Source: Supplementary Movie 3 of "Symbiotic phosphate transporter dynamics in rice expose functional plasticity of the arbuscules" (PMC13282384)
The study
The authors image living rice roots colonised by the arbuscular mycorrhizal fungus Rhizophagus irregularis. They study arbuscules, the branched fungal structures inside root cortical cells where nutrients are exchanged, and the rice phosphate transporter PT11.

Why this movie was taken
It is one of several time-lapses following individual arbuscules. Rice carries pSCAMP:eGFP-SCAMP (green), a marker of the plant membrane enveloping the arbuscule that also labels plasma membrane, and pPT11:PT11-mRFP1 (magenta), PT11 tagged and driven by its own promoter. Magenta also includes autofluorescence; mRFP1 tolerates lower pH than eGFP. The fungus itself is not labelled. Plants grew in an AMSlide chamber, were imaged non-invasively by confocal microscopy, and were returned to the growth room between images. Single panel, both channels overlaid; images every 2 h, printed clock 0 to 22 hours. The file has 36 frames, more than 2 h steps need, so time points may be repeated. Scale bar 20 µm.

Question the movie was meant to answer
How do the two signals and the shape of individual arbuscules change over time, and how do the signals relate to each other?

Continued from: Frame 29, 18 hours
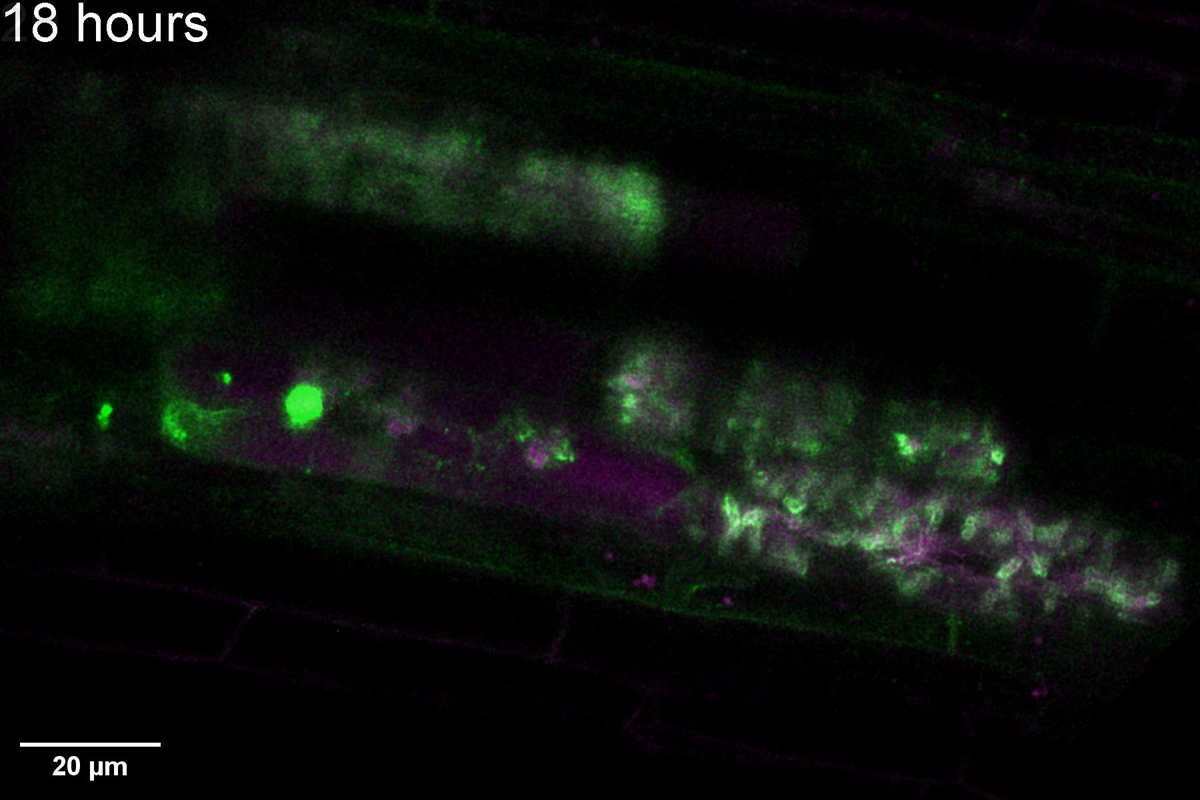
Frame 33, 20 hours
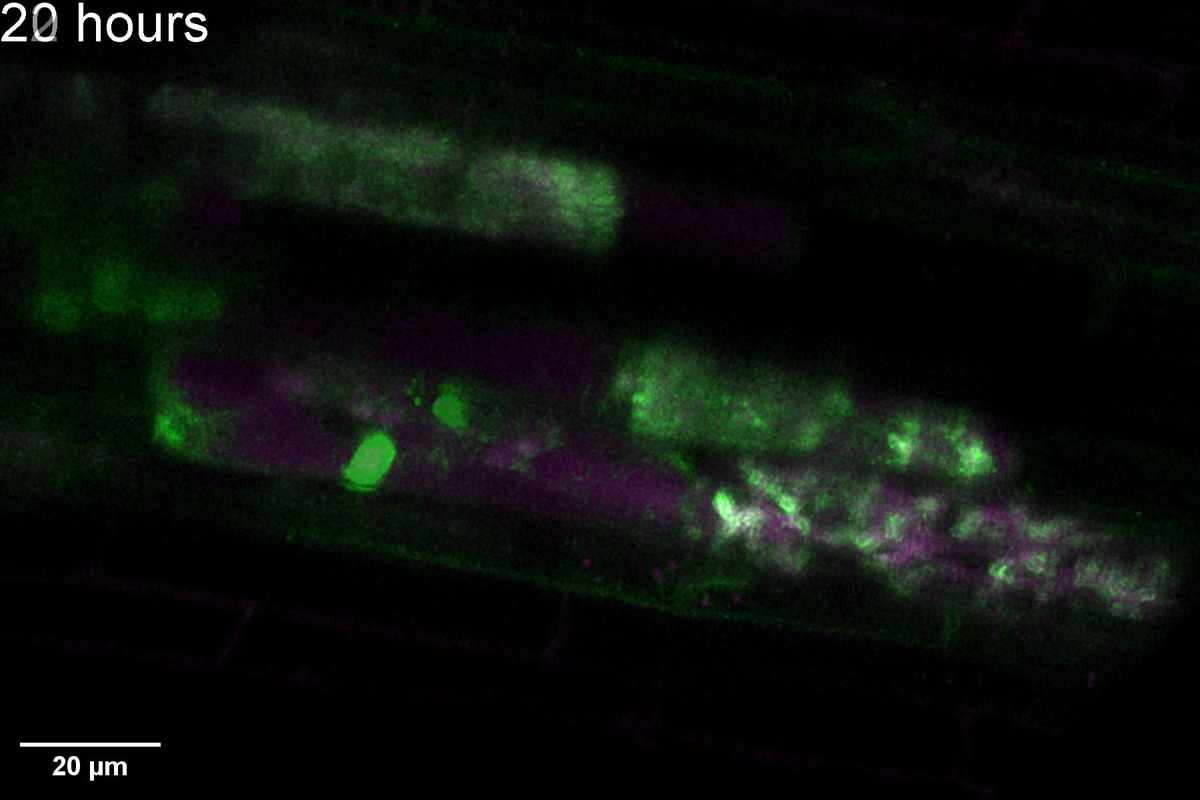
The host cell is still clearing its collapsed arbuscule. The smaller cluster loses most of its SCAMP specks, yet small PT11-channel clumps remain there and where the larger mass lay, standing within the smooth haze that has filled the cell since 10 hours. A central vacuole retaining mRFP1 around leftover debris would explain this.

The bright SCAMP body sits about 12 µm away at 20 hours, elongated against the cell edge. The second, dimmer body comes from a blended 22-hour image, so this is probably one body moving another 14 µm. This supports a loose cargo carried by cytoplasmic streaming; a relocating nucleus with cleaved eGFP is a less likely alternative.

In the neighbouring file, the former wavy-strand arbuscule withdraws about 6 µm from one end between 18 and 20 hours, toward which smooth PT11-channel signal had already gathered and now borders the retreating end. Nearby structures move less than 1 µm, so early retraction is likely, although an internal gap shifts about 4 µm, suggesting spread-out contraction or partial sliding. The long arbuscule shortens slightly further, to about 53 µm, and PT11 in its brightest end falls by nearly half, more than SCAMP does. The looped arbuscule remains branched and PT11-positive.

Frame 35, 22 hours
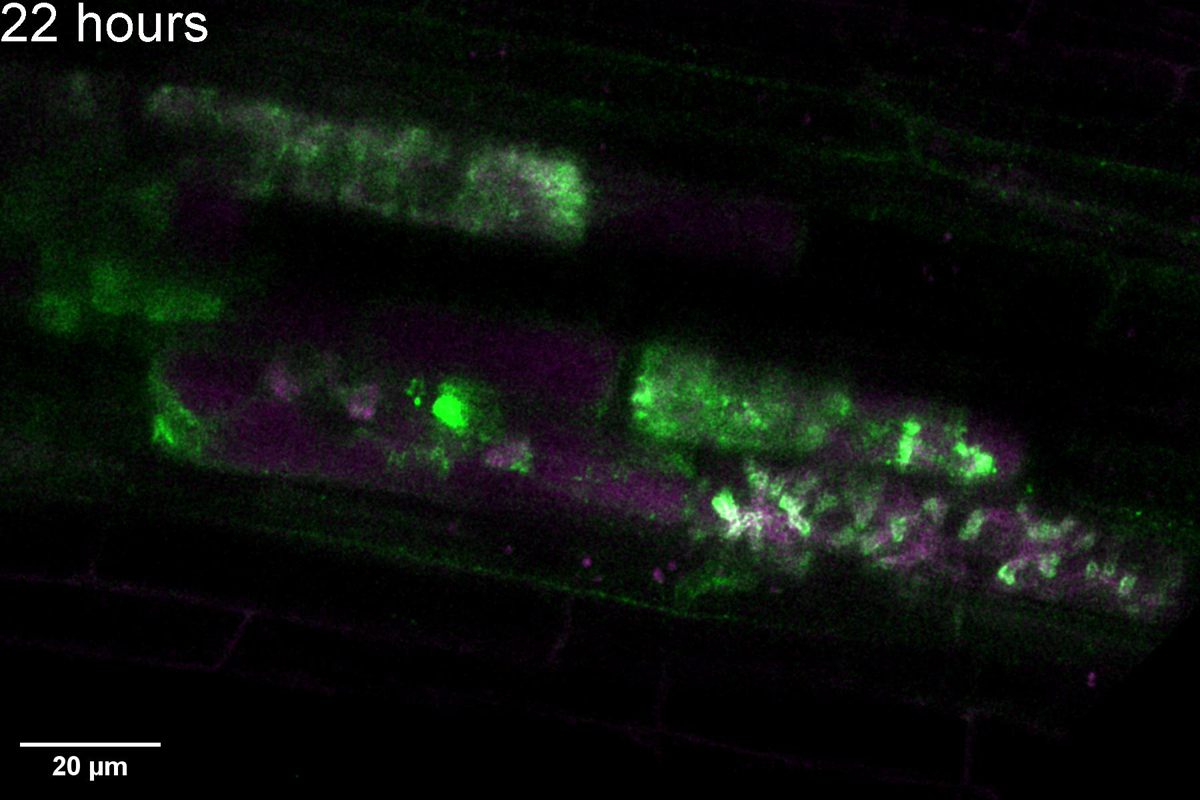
The host cell still holds debris from its collapsed arbuscule. Three compact PT11-channel clumps of about 4-7 µm, one edged by SCAMP specks where the smaller cluster was, stand within the smooth PT11-channel haze, so clearance is unfinished. A single large SCAMP body remains, now rounder and flanked by specks and haze, probably cytoplasm. This fits one mobile body, but loss of one and appearance of another cannot be excluded.

In the file beyond, the former wavy-strand arbuscule shortens by another 4-5 µm while its internal gap and far end hardly move. This favours true retraction over sliding. Smooth PT11-channel signal borders the vacated end, probably a vacuole expanding behind it.

The long arbuscule is declining as well. It now spans about 51 µm, having lost some 10 µm since 14 hours, and its SCAMP brightens into a granular mass while PT11 hardly changes, so SCAMP dominates. Sharper focus contributes to the brightening, but should lift both signals. Retraction with persistent SCAMP and smooth PT11-channel signal at the cell ends also marks collapse in Supplementary Movies 4 and 5.

The looped arbuscule stays branched and PT11-positive, so decline is apparently set arbuscule by arbuscule rather than across the root.

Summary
Rice cortical cells wrap each branch of the fungal arbuscule in new plant membrane and add PT11, which takes up fungal phosphate. Later they dismantle the whole structure. At 0 hours several cells held only coarse, SCAMP-lined branches. In one of them PT11 appeared at 2 hours and rose more than threefold by 6 hours while SCAMP did not fall. By 8 hours this arbuscule was collapsing: it shortened from about 50 to 30 µm and both signals condensed. By 10 hours smooth PT11-channel signal, probably mRFP1 in a vacuole, filled its 75 µm host cell. SCAMP then gathered into compact bodies. One body about 6 µm across and some PT11-channel clumps remained at 22 hours.

Other arbuscules ran on separate schedules. The dense older group lost PT11 faster than SCAMP, most clearly from 8 to 12 hours. The long arbuscule held about 60 µm until 14 hours, then shrank to about 51 µm. The former wavy-strand arbuscule carried PT11 by 8-10 hours and withdrew about 10 µm between 18 and 22 hours. Tufts visible by 4 hours joined into a looped, PT11-positive arbuscule that stayed intact.

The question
The movie largely answers the question for order, less so for mechanism. SCAMP marks young branches before PT11 is evident (0, 2 and 6 hours). The signals then overlap around branches, with PT11 rising relative to SCAMP (6 and 8 hours). During collapse the arbuscule draws in, SCAMP stays on the remains, and PT11-channel signal leaves the branches for smooth compartments (10 to 22 hours). The brightest PT11 fell far more than the cell's total at 10 hours, so it was redistributed more than lost. Supplementary Movies 4 and 5 repeat this pattern in longer-lived arbuscules. Exact timing is limited by 2-hour gaps, blended frames and focal shifts. The PT11 channel cannot separate intact PT11 from free mRFP1 or autofluorescence, and without a fungal label, collapse is inferred from plant membrane. The SCAMP bodies are uncertain too, since similar ones lie beside young arbuscules in Supplementary Movie 4.

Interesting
First, the delay before PT11 appears varies: about 2 hours in the tufts and at most a few hours in the arbuscule that collapsed first, but 6-8 hours after the strand was seen in the former wavy-strand cell. PT11 loading may depend on branch state rather than elapsed time. I am moderately sure. Separate-channel z-stacks with a fungal label and a PT11 promoter reporter would test this.

Second, smooth PT11-channel signal can appear while an arbuscule is still full-length. Beyond the former wavy-strand arbuscule it became visible by about 14 hours and doubled by 18 hours, before withdrawal was seen at 20 hours. PT11 may be routed to vacuoles before collapse. In Medicago an arbuscule-associated defensin fusion also reaches vacuolar compartments around collapse (PMC5784984). My confidence is moderate. A tonoplast marker and immunoblots for cleaved mRFP1 would help.

Third, a falling PT11-to-SCAMP ratio may announce decline. In the long arbuscule it dropped from about 0.8 at 8 hours to 0.65 at 14 hours, before clear shortening, and to 0.45 at 22 hours. My confidence is low to moderate, because focus changed. Longer imaging with z-stacks would settle it.

